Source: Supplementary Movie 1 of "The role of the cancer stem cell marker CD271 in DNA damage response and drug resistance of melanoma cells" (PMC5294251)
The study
The authors compare human melanoma cell lines with different levels of the cell surface receptor CD271 (NGFR), and test what CD271 does in gene expression, drug response and migration.

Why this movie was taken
It belongs to a set of scratch-wound assays on A375 or MeWo melanoma cells stably expressing either GFP-tagged CD271 or GFP alone as control. The file does not say which line or construct this one is. A dense cell layer in a 96-well plate was scratched with a pin tool and imaged in an Incucyte ZOOM (10x objective). Green is GFP (the tagged receptor or GFP alone) over a grey transmitted-light image. Software overlays mark the wound area (yellow) and the migration front (blue). Single field; nominally one image every 2 h for 2 days; printed clock runs from day 0, 0:00 to day 2, 1:00. Scale bar 300 µm.

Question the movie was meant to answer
Do these cells move into the scratch wound, and how do the wound area and its edges change over about two days?

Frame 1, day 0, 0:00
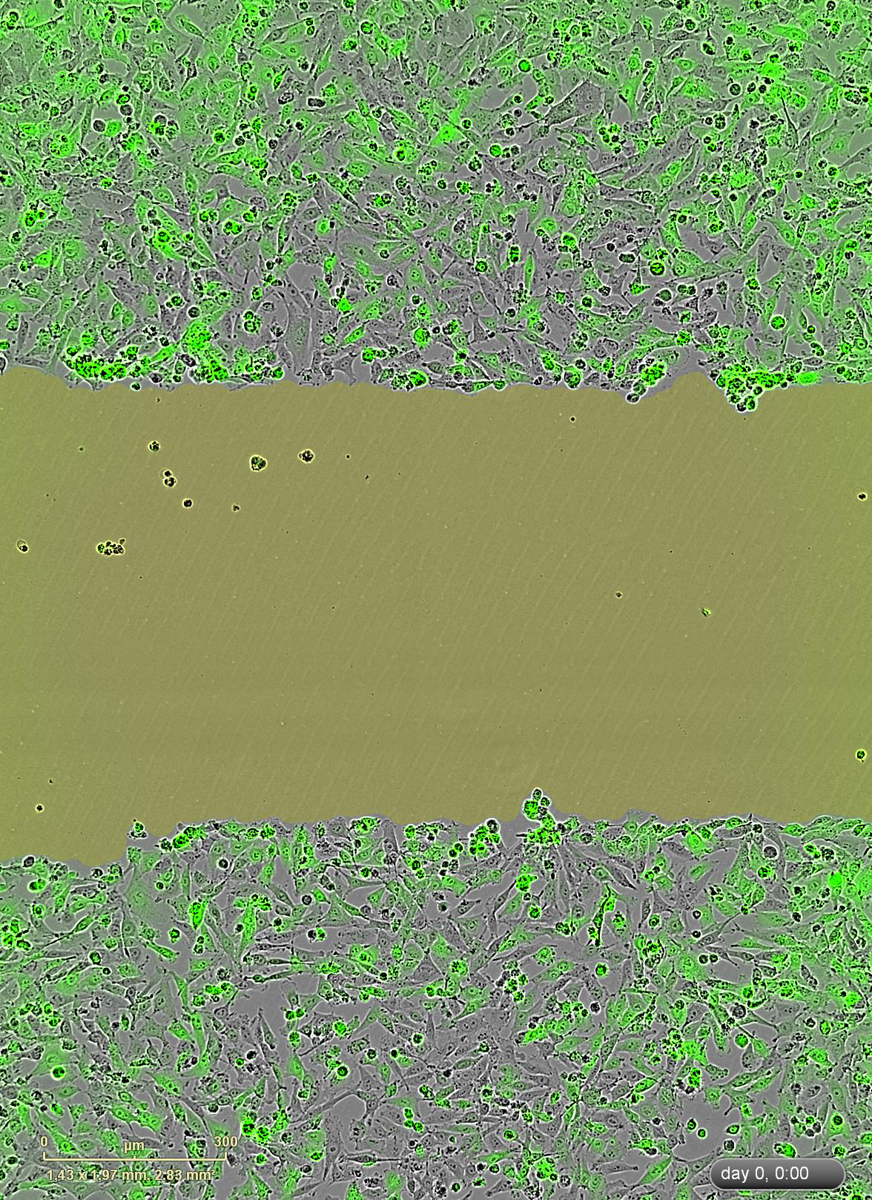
Melanoma cells descend from neural-crest-derived melanocytes and typically migrate as individuals or loose streams, with few of the tight junctions that hold an epithelial sheet together. Scratching removes neighbours from one side of the edge cells, and in comparable assays such cells respond by extending Rac- and actin-driven lamellipodia into the free space, gripping the substrate through integrins and pulling forward, while division behind them adds cells. The experiment asks how well this population does that. CD271, a neurotrophin receptor, is linked in melanoma to a neural-crest-like state and to altered adhesion and motility, but because the construct here is unknown, GFP shows only which cells express the transgene.

The wound is fresh: a cell-free gap of roughly 700–750 µm separates two nearly straight margins, with no spread cells inside it, so migration has not visibly begun. Behind the margins, spindle-shaped and polygonal cells form a dense but incomplete layer with small gaps, and GFP varies widely from cell to cell, indicating uneven expression. Bright, rounded cells cluster along the edges, probably cells damaged or peeled back by the pin, while others scattered through the layer could be dividing, dying or loosely attached. The few rounded bodies in the gap are probably detached cells or debris.

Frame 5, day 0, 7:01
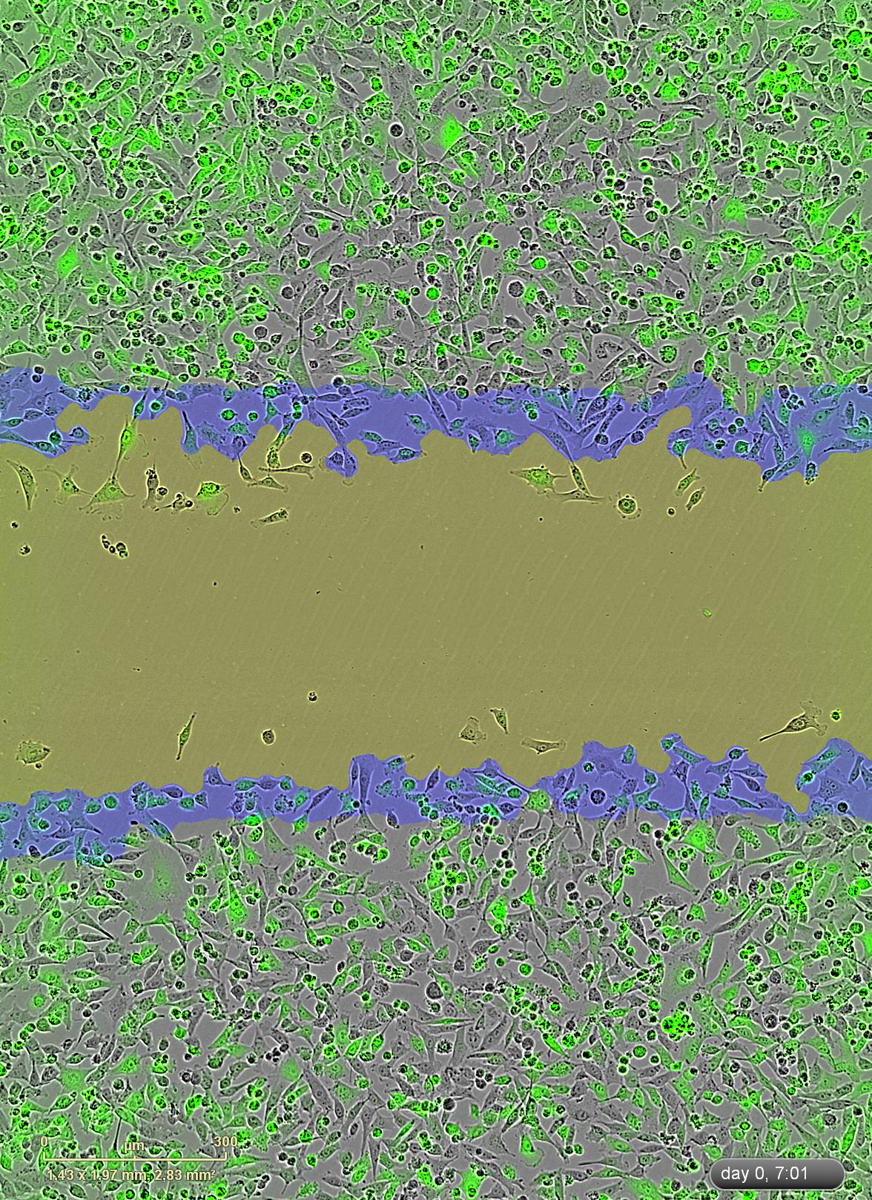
The melanoma cells have switched from lining the wound to migrating into it, and they did so without a visible delay: within the first hour each front already gains about 25 µm once a shift of the whole field is allowed for. By 7 h both have advanced about 90 µm, narrowing the gap to roughly 530 µm. Leading cells have broad, thin lamellae or spindle shapes with trailing tails, consistent with actin-driven protrusion and slower rear release.

The upper front reaches about 100 µm by 5 h, then falls back on the left as several cells separate and sit ahead of it. This favours loosely coupled migration over sheet movement; the software edge therefore understates the farthest advance. Both bright and dim GFP cells lead, so expression level does not obviously select leaders.

At least one rounded body in the gap was viable: it spread within the first hour, so not all were debris. The clusters along the edges dispersed early, by respreading or detachment. Rounded cells have become more numerous behind the fronts; division, crowding or death could explain this.

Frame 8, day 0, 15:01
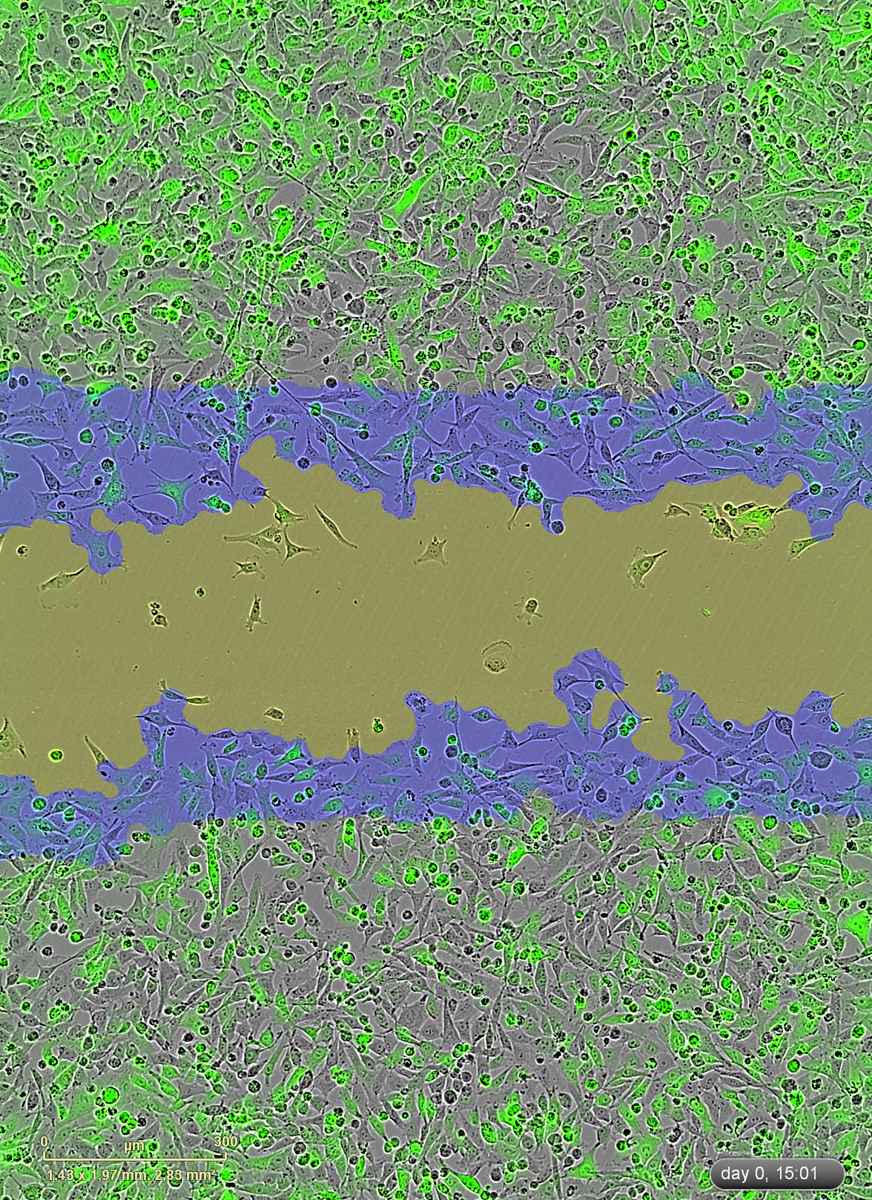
The melanoma cells keep advancing from both sides, but quickly at first and then more slowly: the gap falls from about 530 to 410 µm by 11:01 and only to about 360 µm by 15:01. The upper front gains about 100 µm and the lower about 70 µm in 8 h, an average near 10 µm/h. Most of the upper gain comes by 11:01, when the front on the left reaches the cells that had separated ahead of it, so part of this surge is reconnection, not faster crawling.

The fronts have become ragged because cells advance as individuals and short chains. The band they have colonised is sparser than the layer behind it, with open substrate between spindle and star-shaped cells. Local surges and retreats of the outlined edge partly reflect detached cells joining or leaving the front, not whole groups moving.

Single cells now reach mid-gap, one with a broad fan-like lamella. Others are multipolar or lie parallel to the wound, suggesting outward spread with substantial wandering. The fronts have caught up to where the scouts stood at 7 h. Rounded cells remain common in the layer, so division could be contributing, but its share is unresolved.

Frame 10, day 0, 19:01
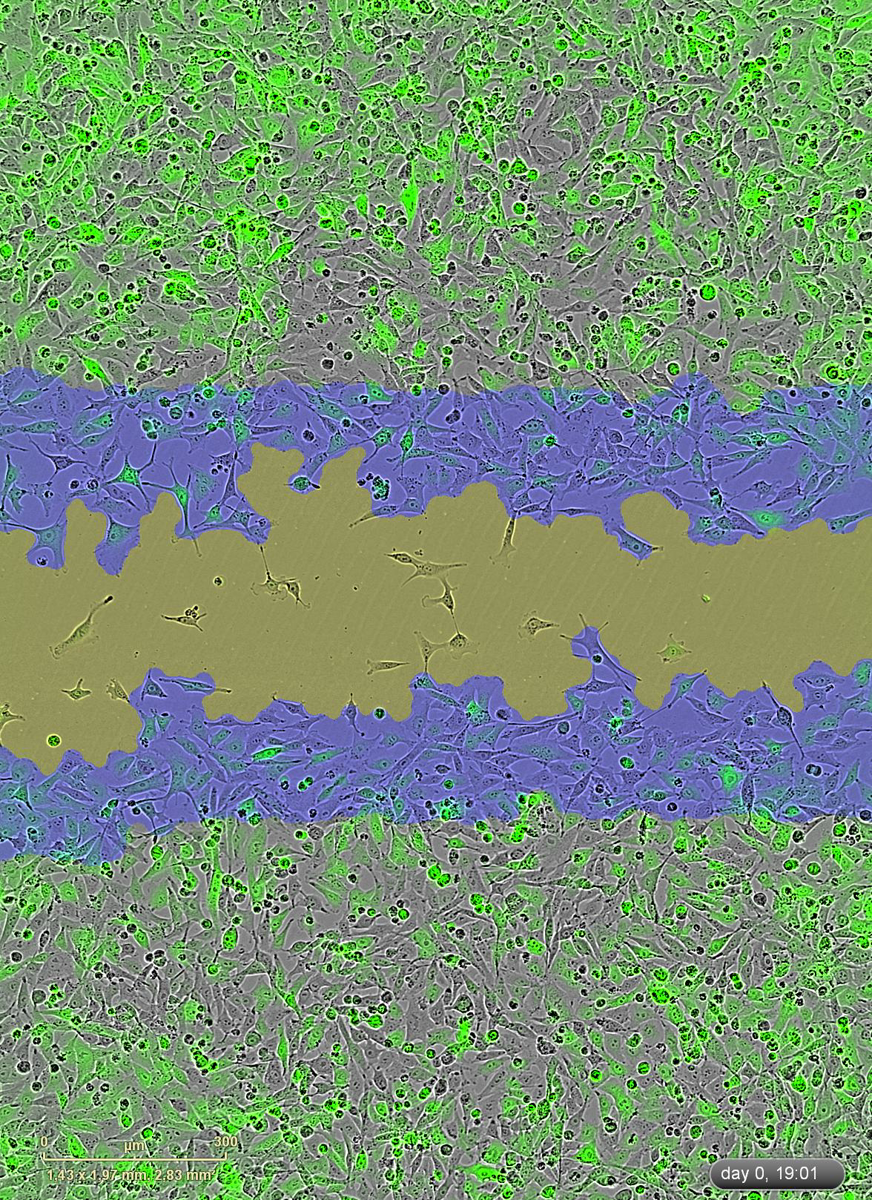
The melanoma cells keep closing the wound, but the gain is uneven in time. The average gap falls from about 360 to about 300 µm, with most of this by 17 h as the upper front merges with the scouts ahead of it. That front then barely advances, and cell-free pockets reopen between its leading cells, while the lower front still creeps forward. Filling behind the pioneers is evidently slow, and weak cell-cell cohesion probably lets them move apart again.

Scouts repolarise within hours: the mid-gap cell with the fan-like lamella is no longer recognisable as such, and spindle-shaped and branched cells now occupy this region. Several form a loose chain reaching almost to the lower front. Their processes could be touching or merely passing, so this is not yet a stable bridge.

One rounded, GFP-positive cell near the lower front has stayed round and almost stationary throughout, longer than mitosis usually lasts, so it is probably dying or poorly attached.

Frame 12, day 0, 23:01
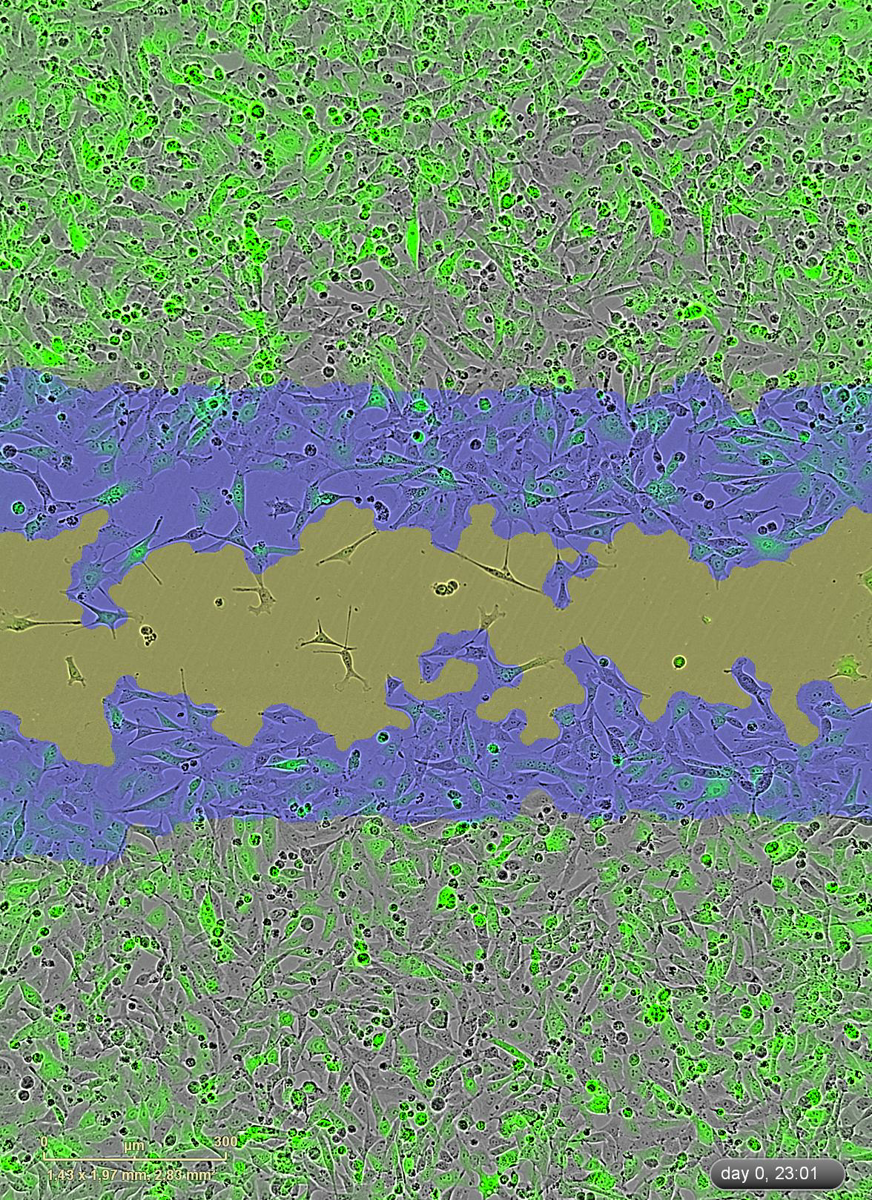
The melanoma cells narrow the gap to roughly 255 µm on average, but they do it patchily, mostly by linking up with scouts and refilling open substrate. The upper front closes the deep pockets that had reopened by 19 h, and the lower front first captures scouts from the mid-gap chain, forming a projection toward the opposite side. That projection then opens holes again, so contacts seem weak and cells keep repositioning. The fronts come within about 60–80 µm at their closest point, without joining.

Some scouts also round up. One GFP-positive star-shaped cell becomes a sphere almost in place, compatible with mitotic rounding or detachment. A paired round body mid-gap could be a division. On the left, a branched cell that already carried a small cluster of granular bodies draws in its processes and becomes a sphere with those bodies still attached, which could be mitotic rounding or early death. Shape alone cannot settle these.

The long-lived round cell at the lower front is still round and almost in the same place, now for about 8 h, which makes a normal mitosis still less likely.

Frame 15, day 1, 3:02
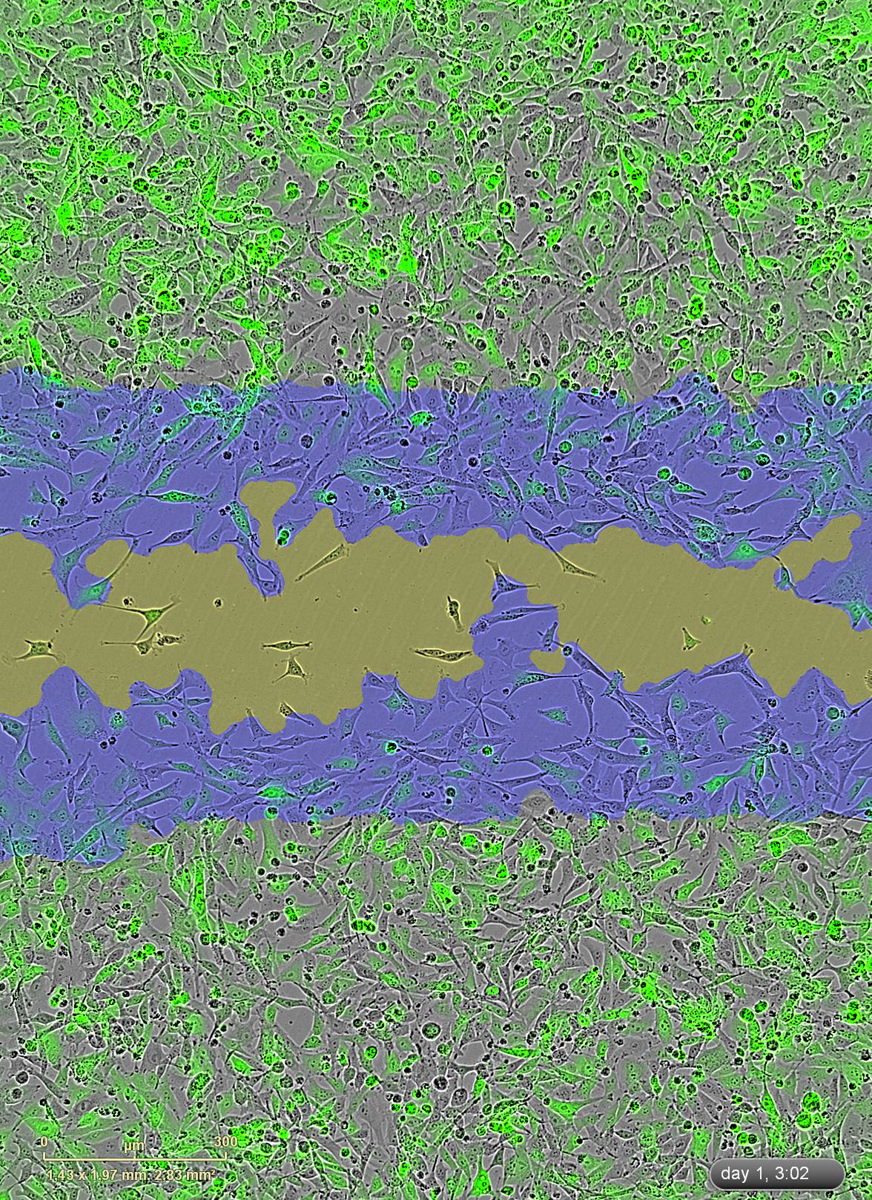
The melanoma cells narrow the wound from about 255 to about 210 µm on average, and almost all of it comes from the lower side: the upper front stalls while the lower one gains roughly 55 µm by filling its bays. The earlier mid-gap projection first breaks up, leaving its cells as separate spindles lying mostly along the wound. By 3 h others have rebuilt it, reaching within about 50 µm of the upper front. At the far right, the upper front joins a GFP-positive scout, narrowing the gap there too. A pocket reopens behind upper leading cells, so pioneers still outpace filling, consistent with weak cohesion.

Scouts may be multiplying. The GFP-positive star-shaped cell that rounded up stayed round for about an hour, and by 1:00 two small spread cells, still touching, occupied its place, favouring mitosis over detachment. The round pair mid-gap also disappears as small spread cells appear nearby, though their identity is less certain. On the left, the sphere with small bodies attached stays round until 1:00; by 3 h an elongated cell with a ruffled end, probably the same one, carries these bodies just beside that place. This points to a living cell, and a second spread cell next to it leaves division possible.

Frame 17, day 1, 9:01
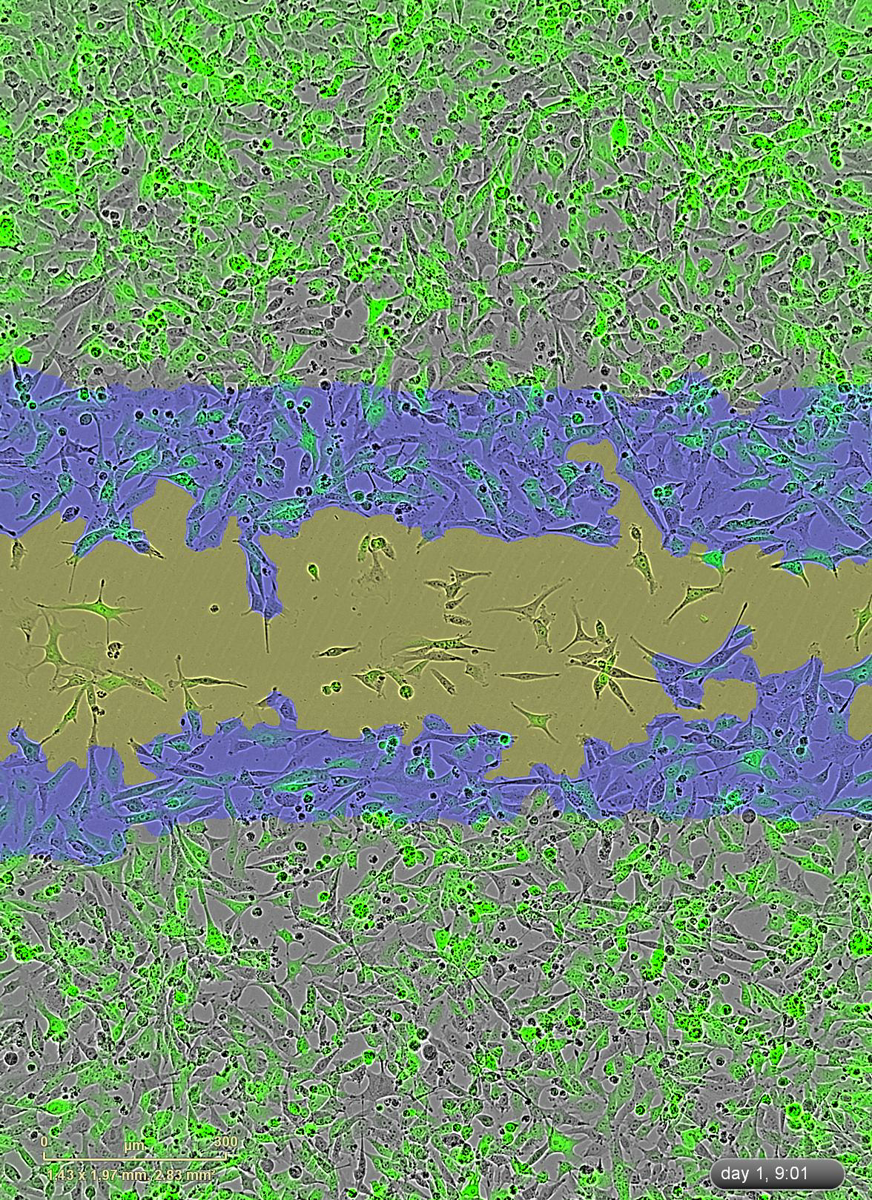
The melanoma cells loosen their fronts and spread through the wound as individuals, so the outlined gap widens from about 210 to about 300 µm while the space inside gains cells. Until 5 h the gap still narrowed slightly, to about 200 µm, and the lower front's projection still reached across. By 9 h, after the clock skips 4 h, that front has lost roughly 85 µm on average and up to about 160 µm locally, and the projection is gone.

This is lost contiguity more than cells crawling backwards: the share of the original wound covered by cells stays level, at roughly two-thirds, while the outline retreats. Free cells in the gap have risen from about a dozen to more than thirty, too fast for division alone, so many were probably leading cells that the software no longer joins to the front, although backward wandering may contribute. On the left they form a loose network; nearer the right, several spindles meet in a star-shaped cluster. Outlined area now underestimates colonisation.

The band behind the upper front looks denser, consistent with filling from behind, though a deep cleft opens toward the right. Several rounded, GFP-positive cells in the gap could be dividing or poorly attached.

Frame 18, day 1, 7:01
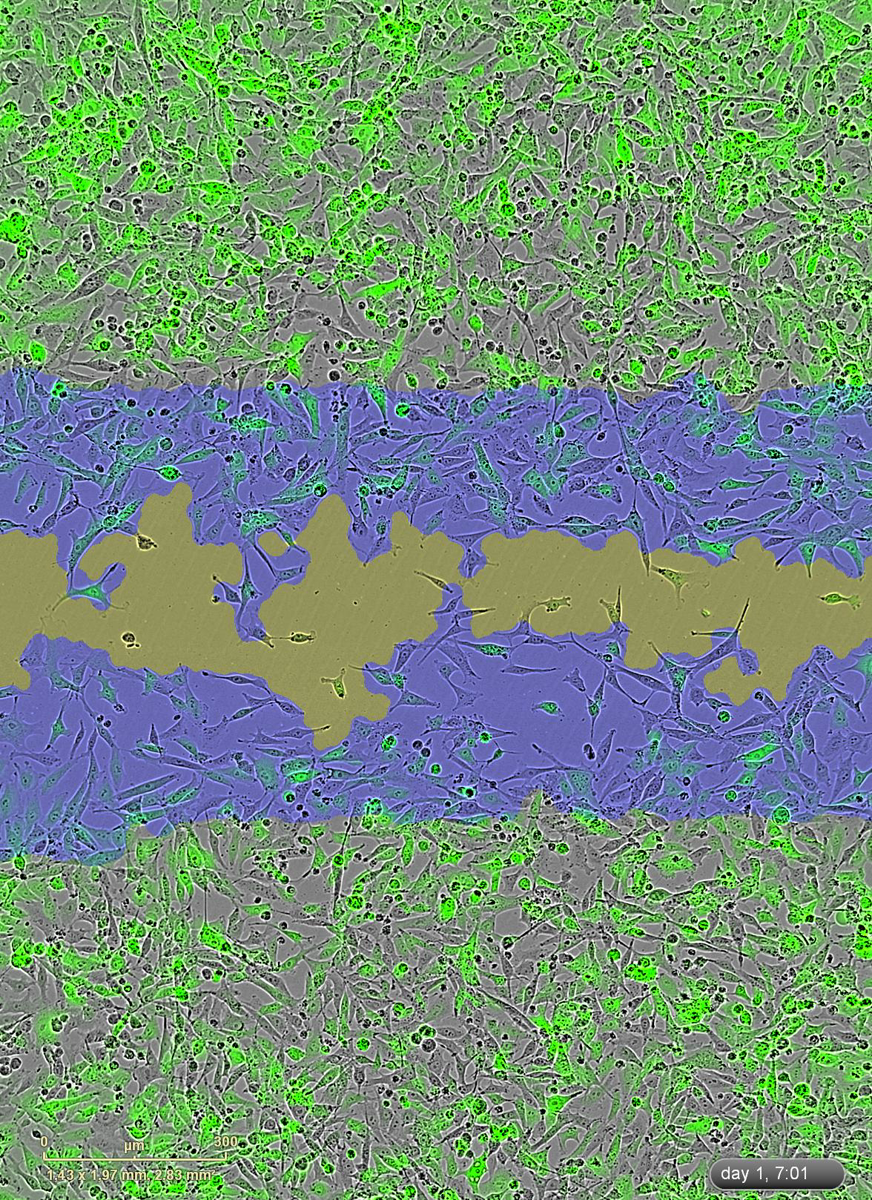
The melanoma cells are at an earlier stage here than in the last note. The clock reads 7:01, and the cell pattern fits that order, so this image fills the 4 h step and belongs before 9:01. At 7:01 the loosely spread cells still count as front: the outlined gap averages only about 180 µm. Near mid-wound a slender chain of spindle cells from the lower front reaches to within about 15–20 µm of the upper one, whose leading cell stretches a thin lamella toward it, so the two sides almost touch but are not joined in outline.

Much of the lower front is already open substrate dotted with separate cells. A spindle-shaped cell lying along the wound stays almost in place from 7:01 to 9:01, yet passes from front to gap as the outline shifts. A compact GFP-positive cell nearby is probably the one that becomes star-shaped by 9:01. This strengthens the reading that most of the apparent retreat was lost contiguity, and places it within 2 h.

The chain has come apart by 9:01, probably because weak adhesion lets its cells separate. A paired round body in the lower front could be dividing, but its daughters cannot be followed.

